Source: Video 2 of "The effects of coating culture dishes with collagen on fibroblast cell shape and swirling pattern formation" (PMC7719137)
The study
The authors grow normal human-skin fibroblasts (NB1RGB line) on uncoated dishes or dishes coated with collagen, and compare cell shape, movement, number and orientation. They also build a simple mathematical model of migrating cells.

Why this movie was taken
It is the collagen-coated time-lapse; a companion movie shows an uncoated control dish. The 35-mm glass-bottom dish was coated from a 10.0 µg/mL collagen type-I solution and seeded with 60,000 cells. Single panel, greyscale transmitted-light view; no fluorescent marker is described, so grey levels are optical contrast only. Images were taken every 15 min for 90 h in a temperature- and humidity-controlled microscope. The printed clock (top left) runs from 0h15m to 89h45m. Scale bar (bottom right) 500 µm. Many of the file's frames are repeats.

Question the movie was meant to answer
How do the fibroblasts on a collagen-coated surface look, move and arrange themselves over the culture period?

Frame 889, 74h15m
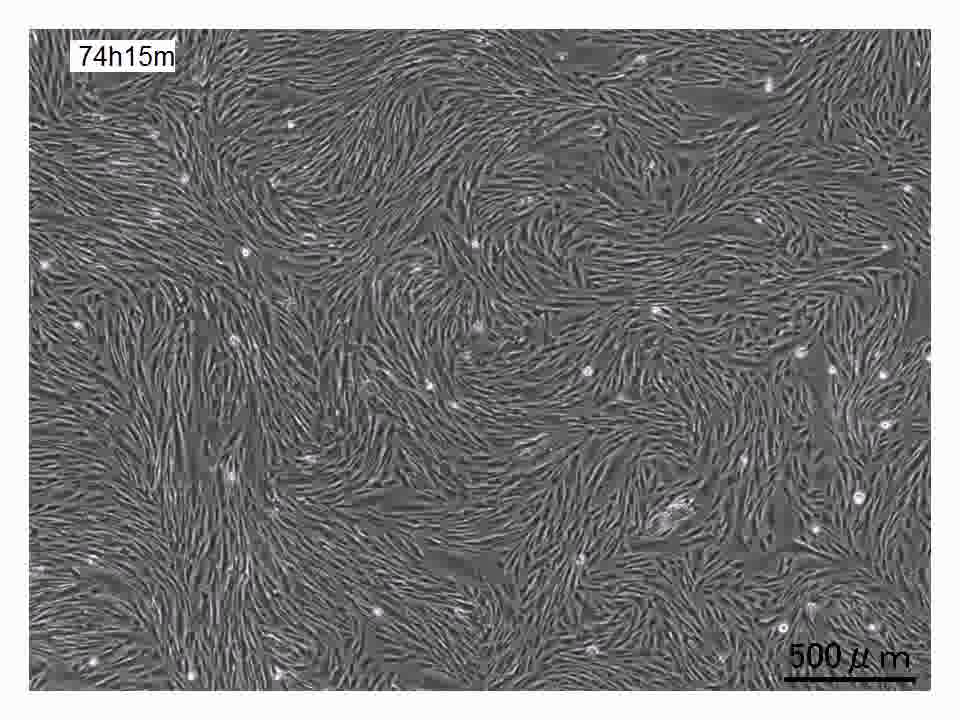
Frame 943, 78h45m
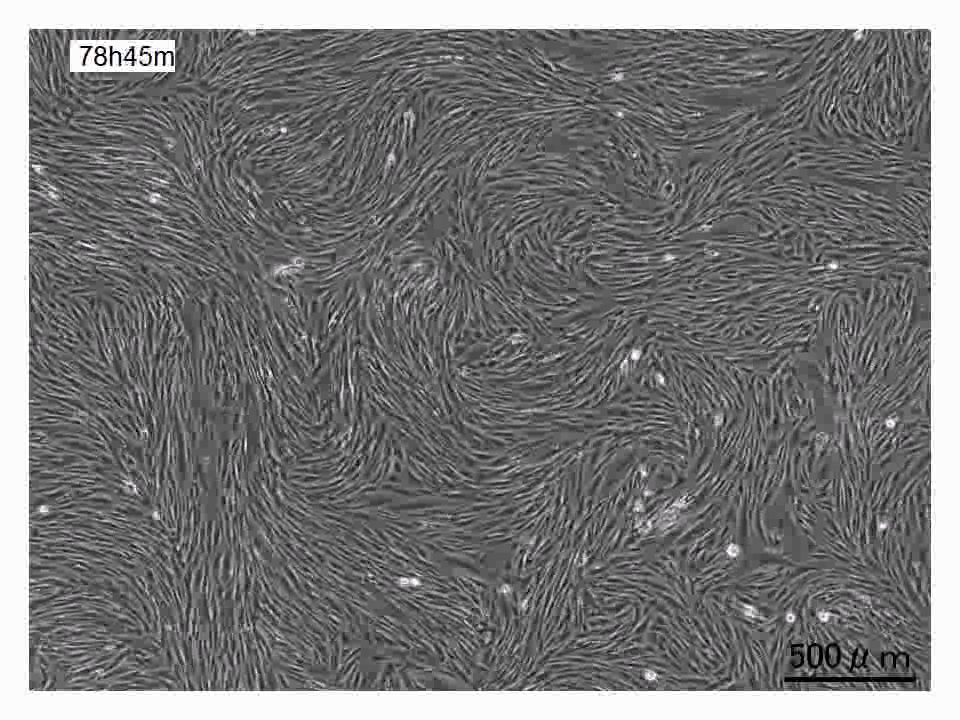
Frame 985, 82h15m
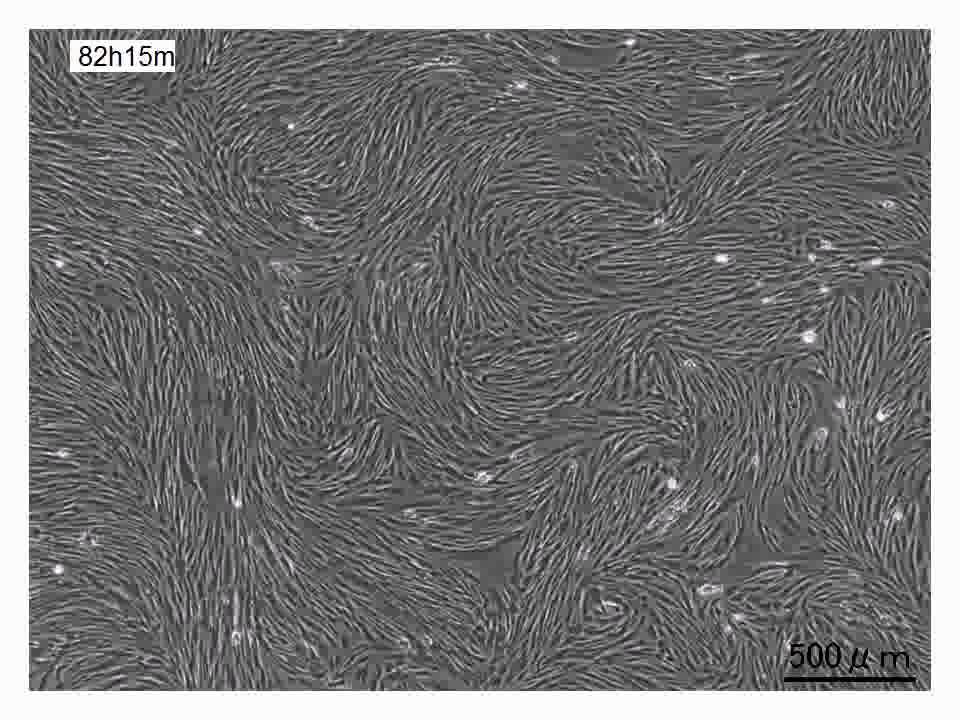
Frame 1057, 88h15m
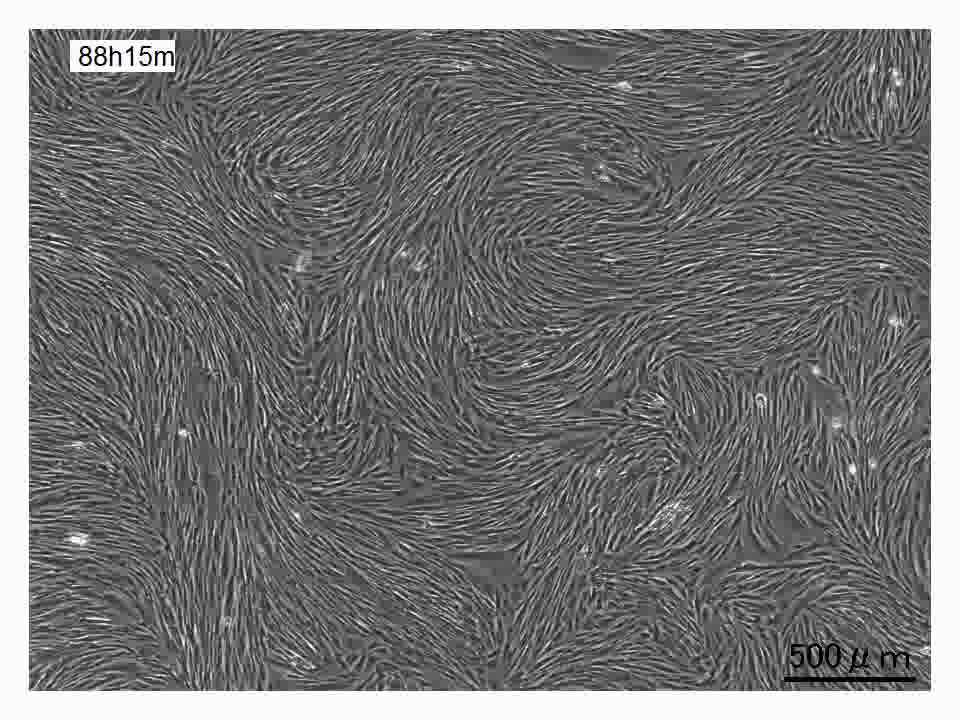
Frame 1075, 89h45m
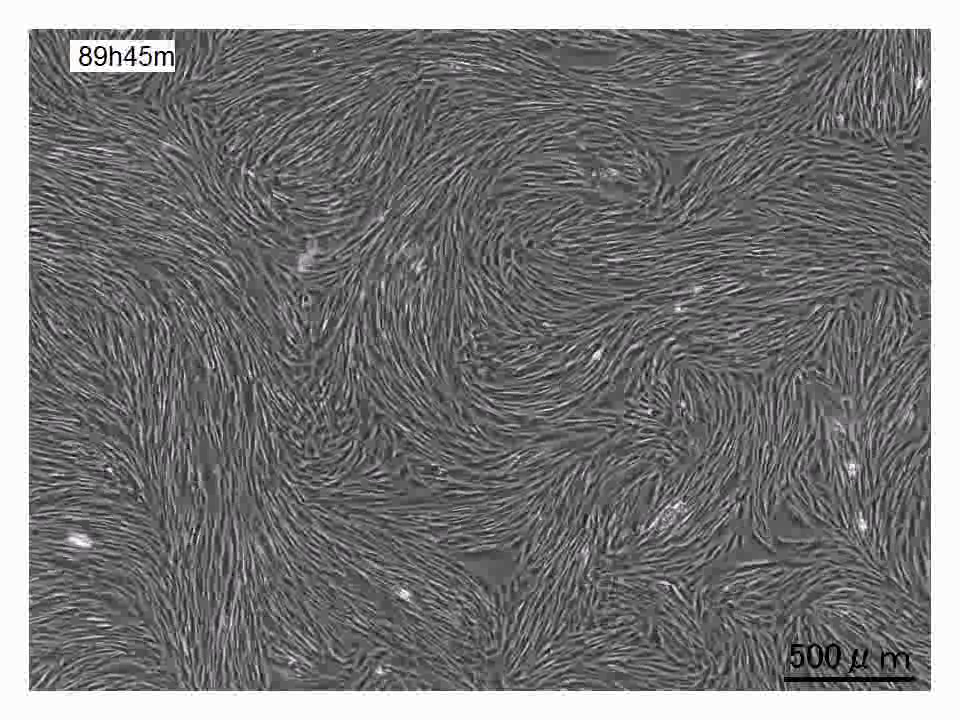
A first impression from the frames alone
A textured clump appears beside a long-lived orientation junction and stays there to the end. Seen: a hazy, textured clump is present beside the star-like junction at 77h00m but not evident at 74h15m. It recurs in every later sheet to 89h45m, moving only by about a cell length, while most round bodies change place within an hour. Known: in other elongated-cell cultures, orientation defects can gather cells or start a second layer. Inference: cells may be piling up, multilayering or being extruded where directions cannot be reconciled. A settled piece of floating debris is the main alternative. The notes do not mention this clump.

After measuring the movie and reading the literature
Drifting debris settles beside a fibroblast alignment defect
The one hazy clump seen beside the place where streams of skin fibroblasts meet appeared whole within a single 15-minute step, so it was most likely a drifting scrap that settled there and not a pile built up by the cells.

When spindle-shaped fibroblasts fill a dish they align in streams, and where streams meet there are points at which no single direction fits. In some cultures such defects gather cells or start a second layer. The first reader saw a hazy clump beside one such point and asked whether cells were piling up.

What cannot be tested comes first. There is one clump in one movie, without depth or death stain, and object identity between 15-minute images cannot be proved.

The clump is real. Its site is at background until 75h30m and at full strength at 75h45m. It is brighter than every earlier time point in 51 of the 57 that follow, and faint but visible in the four viewed of the other six. The neighbouring three-armed (-1/2) defect was already there, about 60 µm from the landing spot.

The manner of arrival argues against local piling up. There is no ramp. A similar hazy scrap is about 1 mm away from the next one at 75h15m, and at 75h30m one lies about 340 µm above the junction; each is gone one time point later. Only six such one-time-point objects were detected in 69 time points, and two are in exactly the two time points before arrival. I infer one object carried by the medium: the last step would be about 1,340 µm/h, against 8.5 µm/h for crowded cells (Fig. 2a). At 84 h the clump turns upright in a single step, as a loosely held scrap might, though replacement by another scrap is possible. Other mobile scraps cross the field at 54-59.5 h.

Evidence against: rounded bodies lingered near this junction at 69-72 h and about 75-76 h, so local cells may contribute or hold the scrap. My detector of lasting brightening was not specific (198 events here, 212 in the control), so landings at defects could not be counted. Whether the defect held the scrap is therefore untested; 5% of random points lie as near a defect at landing, up to 21% later.

Published accumulation and bilayering occur at positive defects, with depletion usual at negative ones. By eye, 0 of 1 control movies shows a comparable landing. The paper's text searched and Figs 1-4 do not mention or show it; Fig. S3 could not be opened. Verdict: real clump, most likely settled debris or a loose cell raft, of little biological interest.

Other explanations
1. Local piling up, second layer or extrusion: about 4%. For: about 60 µm from a defect; rounded bodies lingered nearby before. Against: no ramp, whole in one step; defect is -1/2, whereas accumulation is reported at positive defects. 2. The defect traps or holds passing scraps (could add to the main explanation): about 8%. For: held 14 h; thin areas nearby. Against: n=1; 5% of random points are as near a defect at landing and 6-21% later; the site was chosen because it was a junction; persistent clumps also occur away from mapped defects, at (78,540) in aligned cells, and at (680,510) from frame 1. The number of landings at and away from defects could not be counted. 3. Replacement: the clump after 84 h is a second object, because it turns and shifts about 61 µm in one step; about 10%, and it would still be debris. 4. Codec artefact or lens dirt: about 1%; it arrives, persists in dozens of distinct frames and moves.

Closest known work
PMC10019763 (opened, passages): C2C12 myoblasts accumulate at stationary +1/2 defects and form crossed bilayers; it also cites Elsdale's fibroblast multilayering. Same: aligned elongated cells and a long-lived defect. Differs: gradual local convergence at +1/2; here an object arrives whole at a -1/2. PMC10372565 (opened, passages): fibroblasts denser at induced +1 and sparser at -1 defects; reviews congregation at positive and dispersal at negative defects, not universal. Differs: integer, ridge-induced defects, no drifting objects. PMC10112887 (not opened, title and opening only): model linking extrusion to defects. Nothing is left as new: floating debris settling in culture is ordinary established knowledge, although no paper on that exact event was found.

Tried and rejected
Bright-texture peak finder: mixed with round dividing cells. Persistent-brightening detector: 198 in the main movie and 212 in the control, so not specific enough to count landings or compare with defects. Its strongest main event (16.6, frame 1015) is this clump's later shift, not a new site, and another event lies near the same junction at frame 829 (10.4); viewed, this was a bright elongated body becoming round bodies, different from the hazy clump. The first attempt at this test gave no output. The one-time-point detector found 6 in main and 3 in control, so transient scraps are not special to collagen. Search before 75h15m gave no secure identity.

